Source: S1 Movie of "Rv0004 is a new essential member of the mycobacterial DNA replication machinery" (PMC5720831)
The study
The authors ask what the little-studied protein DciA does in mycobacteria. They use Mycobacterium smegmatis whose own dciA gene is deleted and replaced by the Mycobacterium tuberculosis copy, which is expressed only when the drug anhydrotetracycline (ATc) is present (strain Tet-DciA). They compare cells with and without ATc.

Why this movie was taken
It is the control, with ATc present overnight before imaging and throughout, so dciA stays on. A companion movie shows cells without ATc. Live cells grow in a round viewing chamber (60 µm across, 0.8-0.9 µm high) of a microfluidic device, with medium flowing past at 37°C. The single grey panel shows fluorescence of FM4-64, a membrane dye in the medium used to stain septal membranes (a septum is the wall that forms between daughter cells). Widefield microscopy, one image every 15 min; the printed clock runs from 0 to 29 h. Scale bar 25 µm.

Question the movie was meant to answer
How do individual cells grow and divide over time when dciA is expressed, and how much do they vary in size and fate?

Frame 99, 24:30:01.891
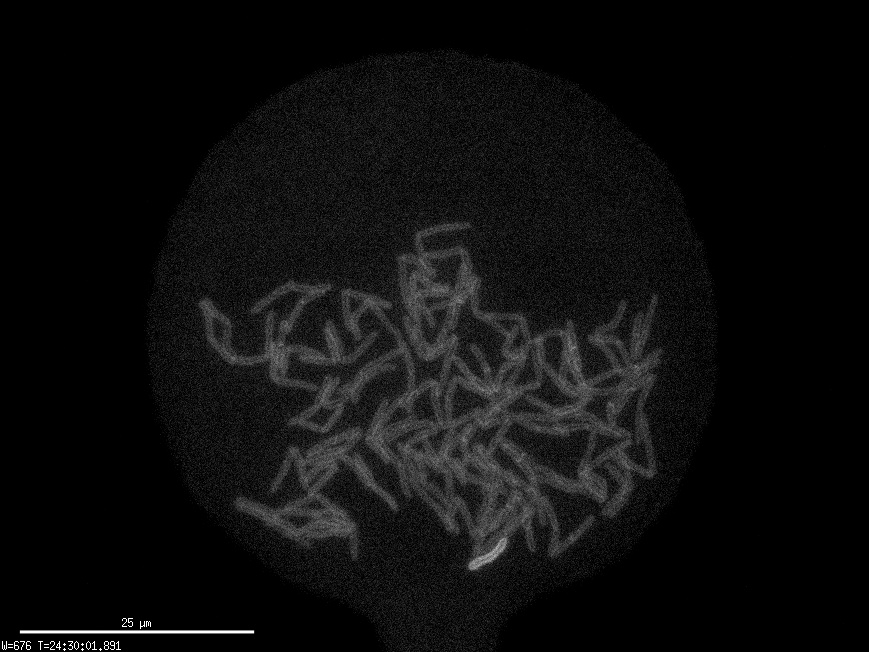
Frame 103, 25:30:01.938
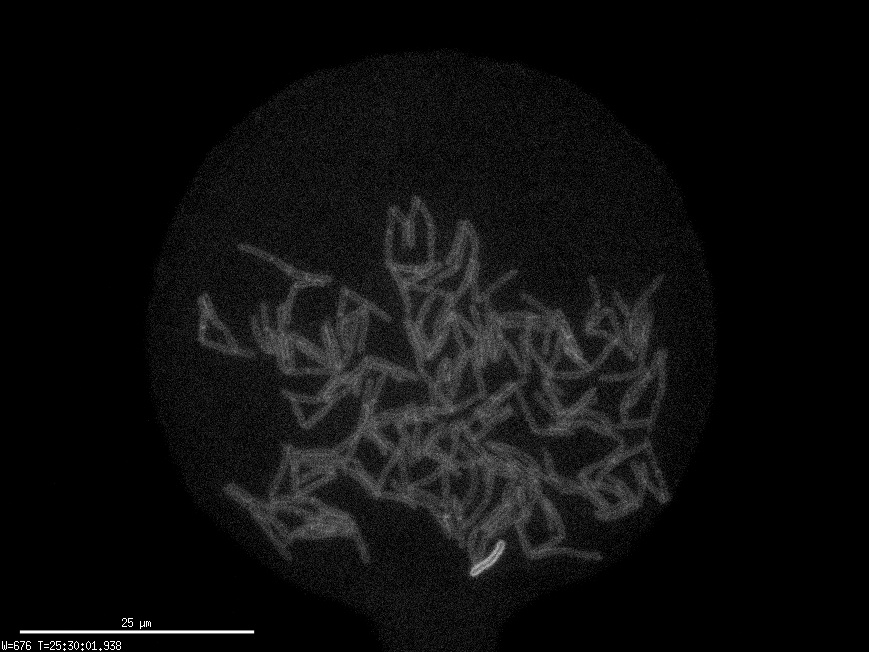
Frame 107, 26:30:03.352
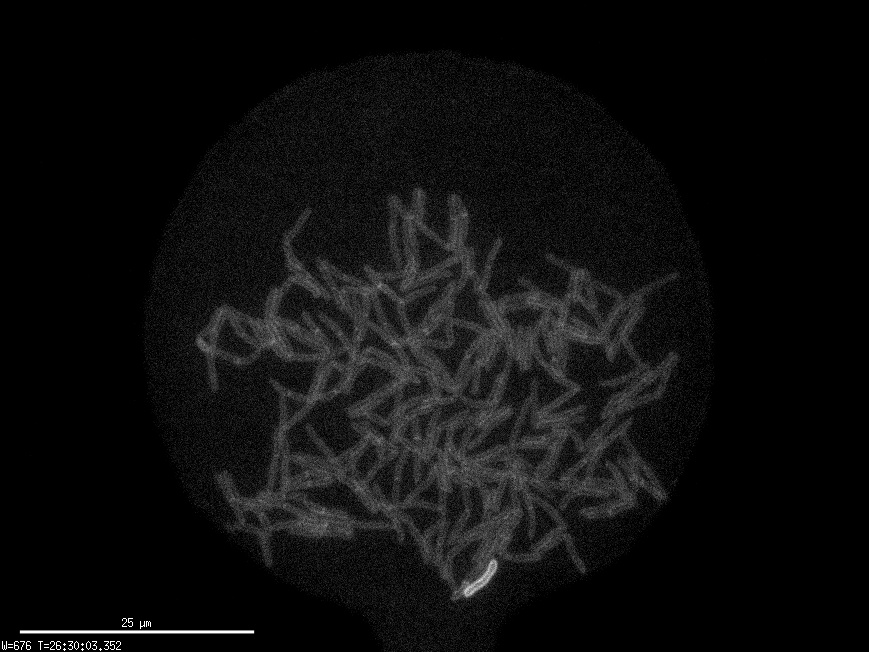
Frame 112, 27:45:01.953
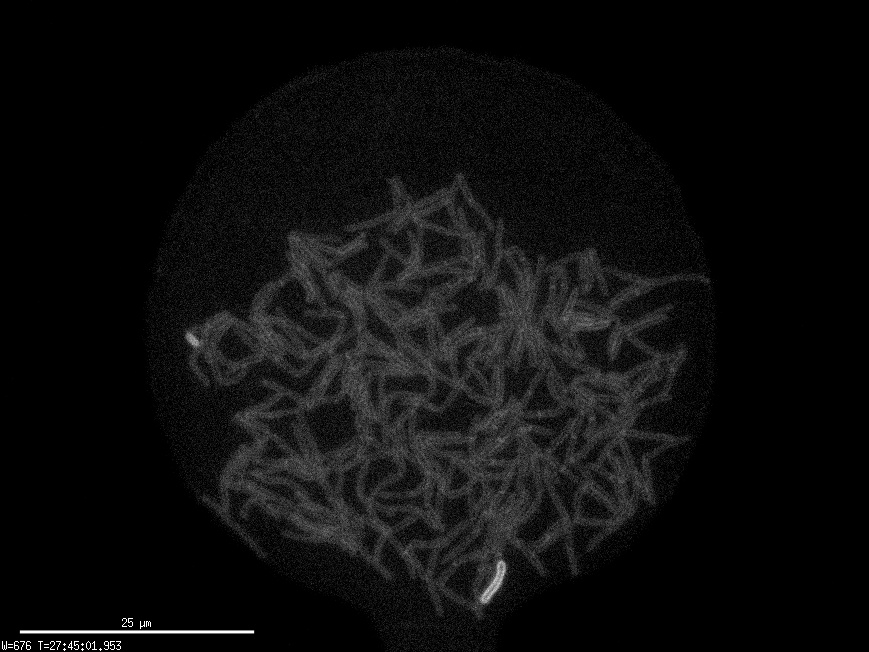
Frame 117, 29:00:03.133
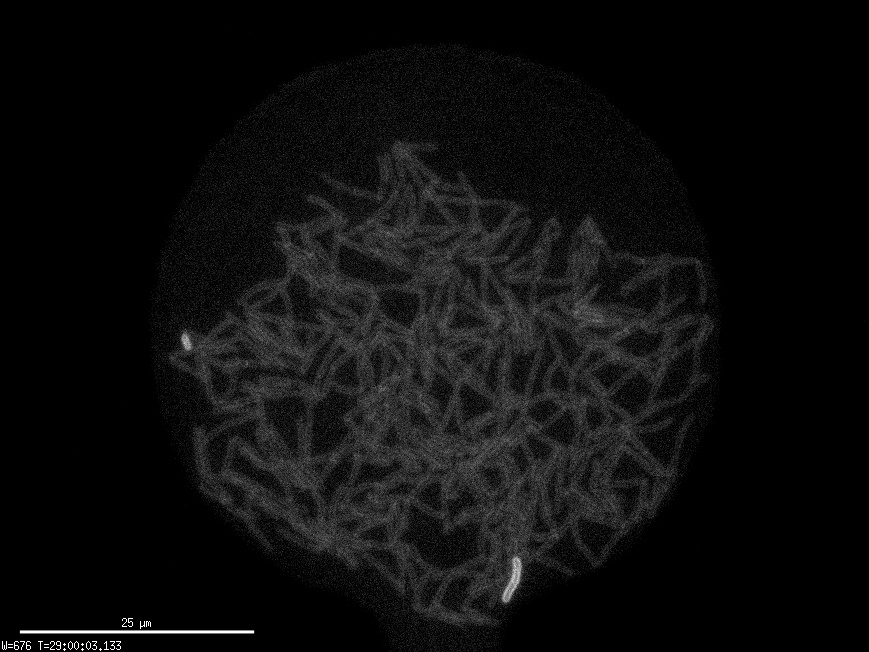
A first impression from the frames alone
A very short compartment, probably a minicell-like daughter of an off-centre septum, becomes strongly stained. Frames: at 25:15–25:45 a focus crosses a rod about 1.4 µm from a corner. The segment between them is brighter by 26:30, stays about 1.7 µm long and reaches about 3 times the typical cell by 29:00. Knowledge: M. smegmatis division is often asymmetric, but resolved segments here are mostly 3–6 µm. Inference: a misplaced septum may have cut off a daughter with little or no chromosome, or envelope damage may have occurred during closure. With DciA linked to replication, a DNA-poor daughter would be a telling failure even in induced cells.

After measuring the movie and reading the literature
A very small newborn bacterium probably dies in controls
In the control movie one mycobacterium divided off-centre, and its unusually small daughter (about 1.8 µm) did not visibly grow and over about two hours filled with membrane dye, which the source paper treats as the sign of a dead cell; why it happened was not tested.

What cannot be tested comes first: the movie has no DNA or viability marker, there is no wild-type movie, and small daughters that survived were not counted. The claim therefore covers one cell.

For that cell the observation holds. A rod at the left margin, one half of an earlier division (frame 94 focus, V by 102), shows a strong cross-focus at frames 101-104. The focus is lost at 105, so I checked identity by distance along the rod. The focus lay 3.3-3.6 µm and the older corner 4.8-5.1 µm from the tip; at 107-108 two bends lie at 3.8 and 5.5-5.7 µm with the bright body between them. The short part of a ~70:30 division is thus the body.

It was as dim as its neighbours until 106. At 107, in the same 15-min step in which the adjoining rod swung out, it was brighter, rising to about 4 times a typical cell above background, or 94 to about 160 raw, unsaturated. It stayed 1.74-1.90 µm long while turning in plane, so it is not a stacked or upright cell.

The source paper uses arrest plus dye uptake as its sign of death, and reports that unusually small depleted cells often died soon after division. It also implies some death in controls and plots +ATc births down to about 1.7 µm. This is a control instance of that behaviour.

Several results limit it. No bright S2 object in the frames checked was under 2 µm; the short S2 example is ~3.4-3.5 µm, not 2.6 as I first wrote. Of the two lastingly bright S1 cells one is short and one is 5.3-5.6 µm, and the long one brightened well after it had already formed a V with its neighbour. So neither small size nor separation is a general trigger here. Brightness alone can reverse: one S1 rod flashed for a single frame and an S2 cell faded. Our cell stayed bright for 11 frames, but was followed for only two hours.

The 'minicell' part is untested. Anucleate cells are 0.6% in wild type and about 31% without ParA, where divisions are misplaced, so the idea is plausible and already known as a kind; DAPI counts with ATc showed none in the 0% bin.

What remains new is a single case with DciA on. A nucleoid marker and the fate of every sub-2 µm daughter would decide the cause.

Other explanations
1. Anucleate 'minicell' (first reader): 0.2. No test possible here. A 30% cut is not a classical polar minicell; the paper's +ATc births include one cell near 1.7 and one near 1.9 µm of 150; +ATc DNA counts have none in the 0% bin (n=100 per time). 2. Envelope damage while pulling apart, whatever the size: 0.35; supported by onset in the separation frame (1 of 1 small event) but not by the long S1 cell, whose onset was not at its own separation. 3. Spontaneous death unrelated to division: 0.3; supported by the long cell. 4. Overlap or cell on end: 0.02; the body keeps length and width while turning in plane and is bright for 11 consecutive frames, unlike the overlap at x~590, y~320. 5. Display scaling or focus: <0.02; neighbours dim as it brightens. 6. Leftover effect of imperfect DciA supply: cannot be tested without wild type.

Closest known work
Nearest: PMC5720831 (opened in passages): same strain, dye, device and event type (small cells dying soon after birth), reported under depletion. What is left as new: one such event with DciA on. PMC10714820 (opened in passages): M. smegmatis without ParA has misplaced division and 30.8% anucleate cells, against 0.6% in wild type; no death follow-up in the passages read. PMC5871693 (opened in passages): review; unequal birth sizes are normal, and cells deficient in chromosome partitioning can divide at off-centre troughs; no Min or Noc homologues. PMC3438161 (opened in passages): septal spots within the central 20% of cell length (n=23), so a 30% position lies outside that range. PMC10928101 (opened in passages): very few propidium iodide-positive cells in wild-type microcolonies; envelope weakness at new pole and septum in LAM mutants. PMC10482377 (opened in passages): mycobacterial MinD homologues rescue E. coli minicells.

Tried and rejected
CORRECTION to the first draft: it gave the S2 short body as ~2.6 µm; that value belonged to another object. The traced cell is ~3.4-3.5 µm, so it is not a second sub-2 µm case. Automatic length of that S2 cell in frames 108-116 merged with neighbours and was not used. S2 objects of ~1.5 µm at y>600 are cut by my mask and were discarded. S2 margin-cell reading at frame 149 (181) probably includes a nearby bright cell and was not used. In S1, the object at x~590, y~320 was rejected as overlap; the rod at frame 101 is a one-frame flash, cause unknown. A count of all sub-2 µm daughters and their fates was not made because cells are not resolved in the packed colony, so the claim that small daughters die more often with ATc is not made.

